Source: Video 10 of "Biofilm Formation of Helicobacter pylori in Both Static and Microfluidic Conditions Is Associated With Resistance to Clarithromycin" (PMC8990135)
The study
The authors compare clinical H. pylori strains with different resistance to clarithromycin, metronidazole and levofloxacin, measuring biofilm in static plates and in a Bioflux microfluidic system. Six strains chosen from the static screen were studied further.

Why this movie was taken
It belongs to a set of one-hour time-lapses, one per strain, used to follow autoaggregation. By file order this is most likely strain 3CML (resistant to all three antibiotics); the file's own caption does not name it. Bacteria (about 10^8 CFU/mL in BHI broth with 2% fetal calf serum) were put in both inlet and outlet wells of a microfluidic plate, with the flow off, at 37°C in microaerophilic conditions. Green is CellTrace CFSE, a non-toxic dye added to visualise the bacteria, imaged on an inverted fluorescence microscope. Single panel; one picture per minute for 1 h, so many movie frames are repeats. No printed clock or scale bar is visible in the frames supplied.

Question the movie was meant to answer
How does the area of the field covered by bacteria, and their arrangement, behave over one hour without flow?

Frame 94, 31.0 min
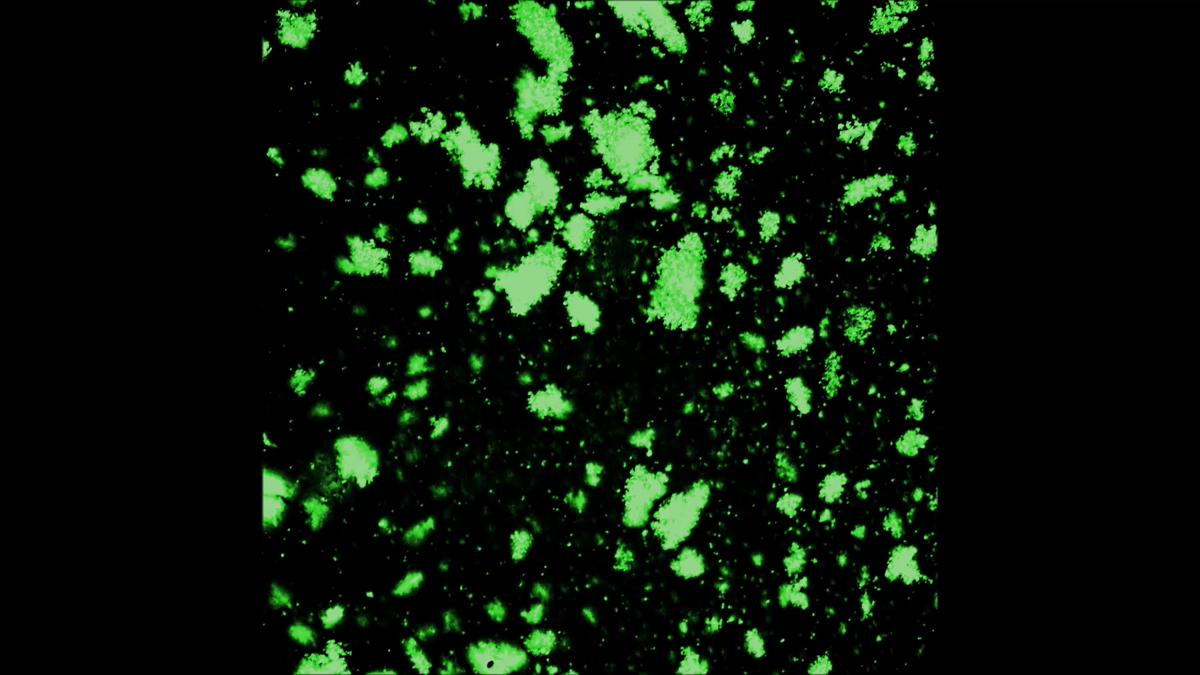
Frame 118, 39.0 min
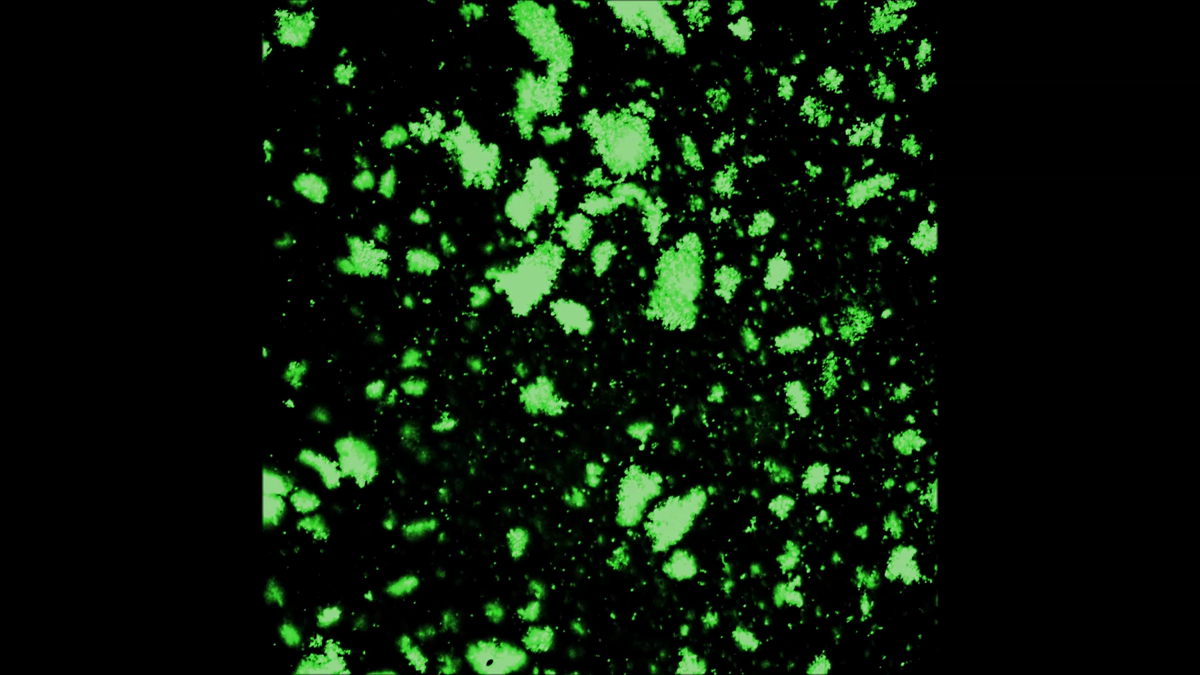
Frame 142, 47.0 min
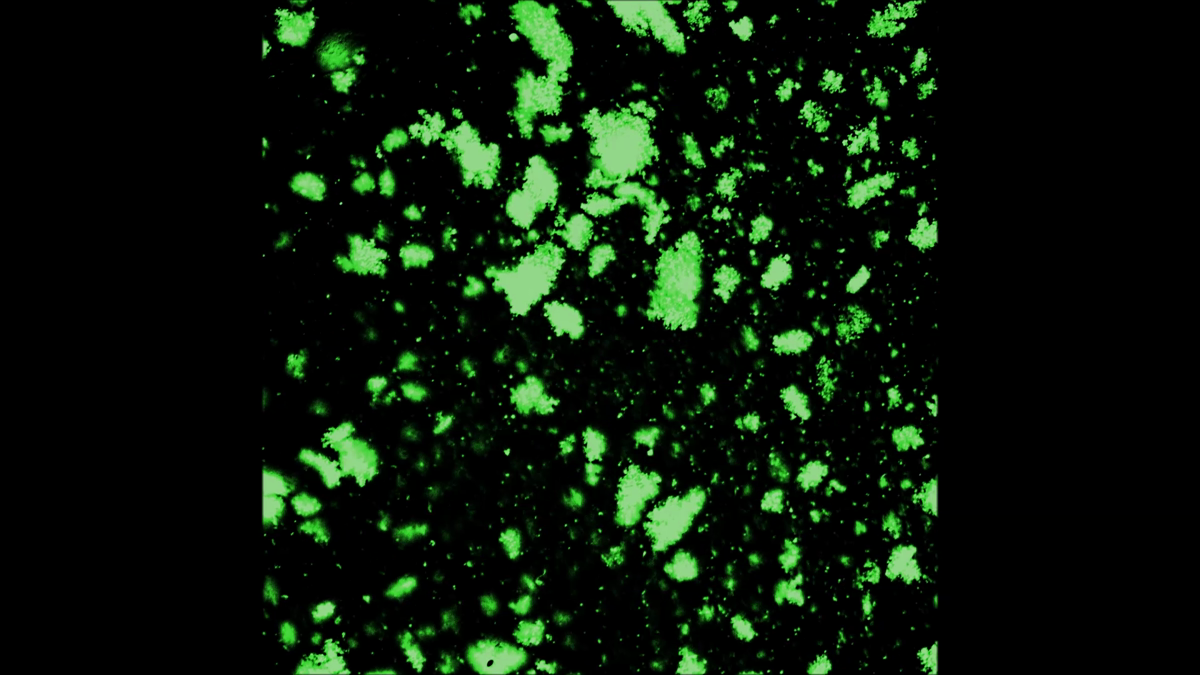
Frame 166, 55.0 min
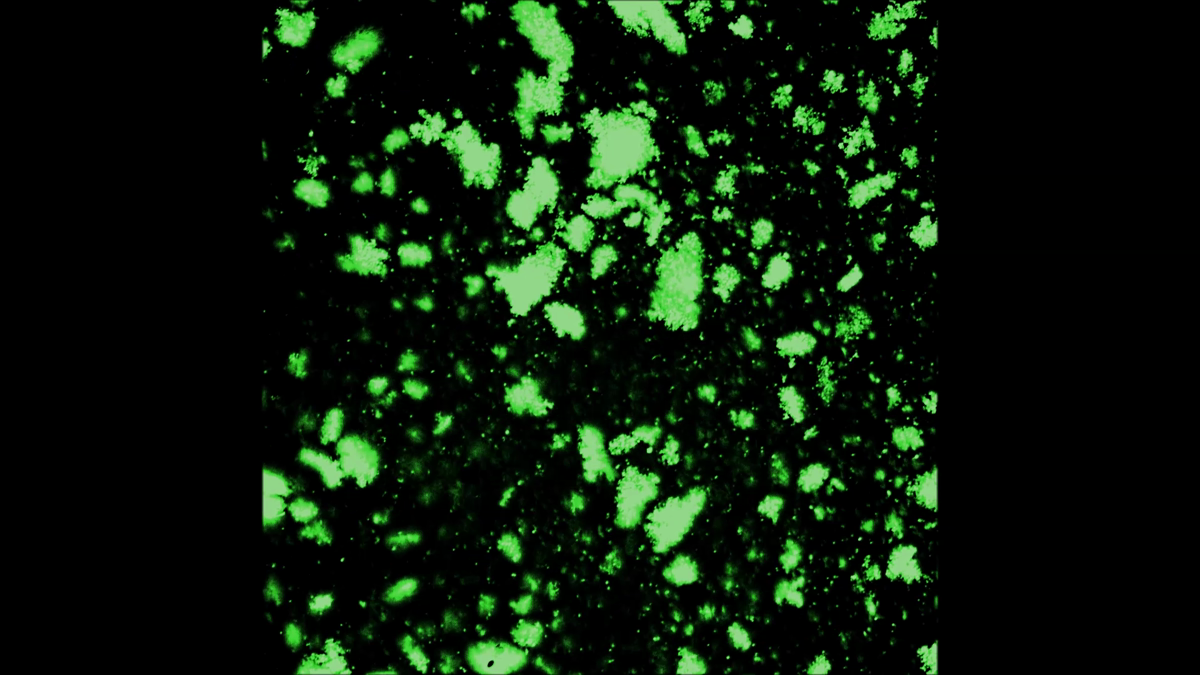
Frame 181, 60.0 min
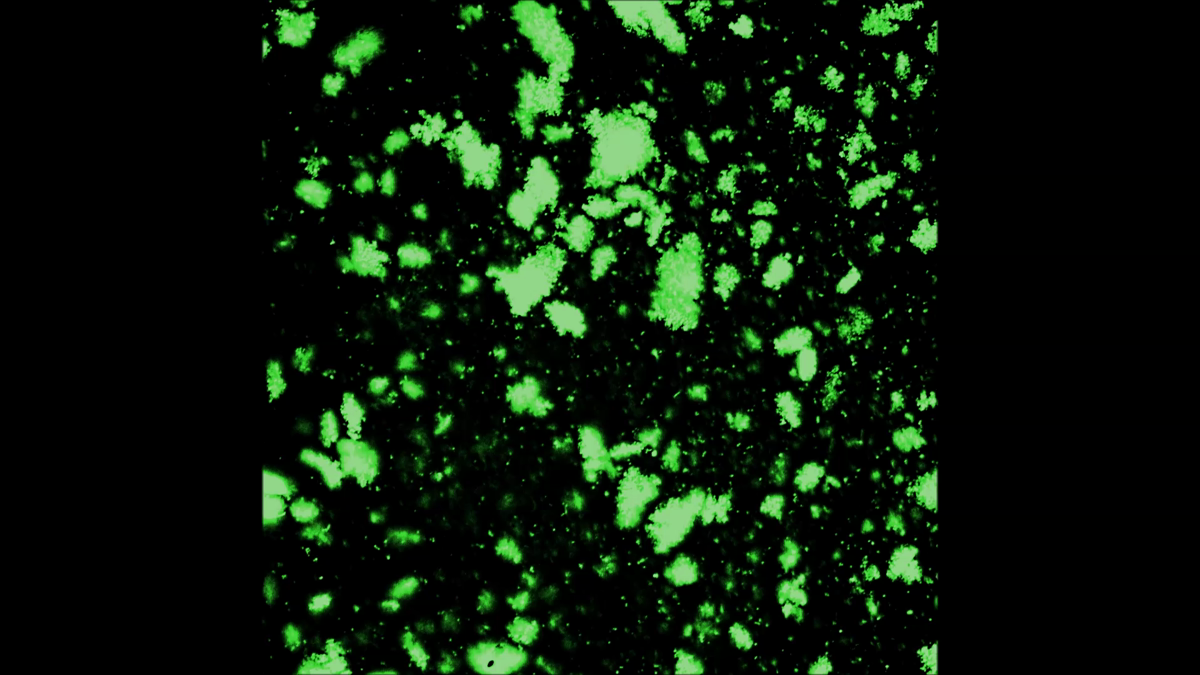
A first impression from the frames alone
Large compact aggregates keep arriving up to the last minutes without flow, when the largest should have settled first. Frames: compact multicellular clumps still come in at 31, 47, 53 to 55 and 58 to 59 min, some as large as those that landed in the first minutes. Established knowledge: settling speed rises steeply with aggregate size, and microfluidic channels are shallow, so a fixed initial set of clumps should clear large ones first. Inference: something resupplies large clumps, either aggregation in the suspension during the hour, lateral transport from the wells, or detachment from the roof or walls. The notes suggest late clumps fell from higher or drifted in, but do not test whether that can last an hour. Continued aggregation in suspension would be the real autoaggregation signal, hidden by settling.

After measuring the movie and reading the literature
Bacterial clumps keep landing for an hour
In one film of H. pylori without flow, 9 of 26 sizeable clump landings came after 30 minutes, although the very largest landed in the first six; where these late clumps came from was not tested, but settling from liquid deeper than the microchannel is the likeliest reading.

What could not be tested comes first: no film here shows the depth of liquid, the position in the plate, sealed wells or a freshly dispersed suspension. The arrivals are seen; their source is inferred.

In this hour-long film of H. pylori without flow, clumps really do keep arriving. I counted every dark patch that became lastingly bright. Of 26 landings of 300 pixels or more, 9 came after 30 min (11, 4, 2, 3, 3, 3 per ten minutes), with the same shape at two other thresholds. The late ones are solid: faint haze at 30 min, an 844-pixel clump at 31, others at 48, 58 and 59. Size does not fall significantly with time (p=0.25), but the first reader overstated the case: all 3 landings above 1000 pixels came by 6 min, and clumps of up to 3,650 pixels were already down at the start.

The repeat is weaker. Some landing after 30 min occurs in 5 of 5 films catalogued, a large one in 4 of 5, but outside the main film only one each. The biggest land first in 2 of 5; in Videos 7 and 8 the largest lands late.

The physical argument is sound if the channel is 75 um deep, as reported for BioFlux: clumps of 3-10 um radius would clear it within minutes. A stricter test is the cell budget: at the stated 10^8 per mL, that column can cover about 1-2% of its floor, while this film starts near 10% and gains 11 points. Cells must come from elsewhere, or the stated number is far too low.

The weak link is the shallow channel. The films show no walls; the flow pictures do. Both wells held 1 mL, coverage is of an 'observation field', and aggregates were later spun in tubes. The group's later version uses 12-well plates. I infer, at about 50%, settling of mostly preformed clumps onto a well floor. Against it, dense 10 um-radius clumps should clear even 10 mm in under half an hour, so late landings need loose or smaller clumps, or new ones. Fresh clumping (27%) and residual flow (16%) remain open. Roof detachment is unlikely: 0 of 23 sites showed haze two minutes earlier.

The paper plots rising coverage as autoaggregation, not landings by size. A review already warns that static assays mostly measure aggregation that has already happened. This is a counted case of that caveat; it does not show that the strain difference is wrong.

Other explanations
1. Clumps newly assembled in suspension during the hour, then settling: about 27% as the main source, and may coexist with the best explanation. For: landings continue to 59 min, later than the settling estimate for dense 10 um-radius clumps; the largest landing is late in Videos 7 and 8. Against: a 75 um column holds too few cells, so this too needs a deep pool; large clumps already lay there at time 0; no clump was watched forming in suspension.
2. Sideways supply from the wells along a true channel by residual level-driven flow: about 16%. For: solves the cell-budget problem; some clumps creep sideways. Against: hazy forerunners lie near or over the landing site; no uniform drift; fast-settling clumps should drop out near the inlet (inference). One picture a minute cannot exclude it.
3. Detachment from roof or walls: about 3%. Against: 0 of 23 landing sites show haze two or three minutes earlier, though clipping could hide faint roof clumps.
4. Display, focus or repeated-frame artefact: under 2%. New clumps persist, are sharp, and are found at three thresholds.
5. A fixed population in a 75 um column: about 2%. It would need far more cells than the stated concentration and nearly buoyant clumps (calculation).

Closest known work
Nearest: PMC6605025 (opened, passages), Trunk et al. 2018 review. Same: static assays record settling, 'in most cases sedimentation assays measure aggregation that has already taken place', and non-aggregating strains settle too. Differs: tubes and turbidity. Left as new: only the count and size of single landings over time in an H. pylori film, and the cell budget for the stated plate.
PMC11513322 (opened, passages), same group 2024. Same: one picture a minute for 1 h, CFSE, coverage called autoaggregation, same strains. Differs: 12-well plates and aggregate sizes after 1 h; no arrival time by size in the passages read.
PMC4909806 (opened, passages): BioFlux channel depth 75 um, width 350 um; other bacteria, under flow. The source plate's own depth is not stated in the passages read.
PMC9966259 (abstract opening only): B. subtilis aggregates assembling in suspension.
PMC8990135: source.

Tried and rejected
Global drift as the cause (3.5 px or less). Transient-blob counting for clumps in flight: 150 hits, mostly noise or small clumps, not used as a rate; replaced by haze at known landing sites. Patch tracking for a common flow direction: many weak matches at the search limit, so no flow claimed or excluded. Counting small spots to find when single cells run out: flat after about 15 min in Video 10 and about 20-25 min in Videos 5 and 6, which is against steady single-cell supply if taken at face value, but rising to 45-60 min in Videos 7-9; crowding and compression confound it. Pixel size from cell length: not reliable. Channel movies (Videos 1-4) were not opened, as the five openings were spent, so magnification was not compared directly.

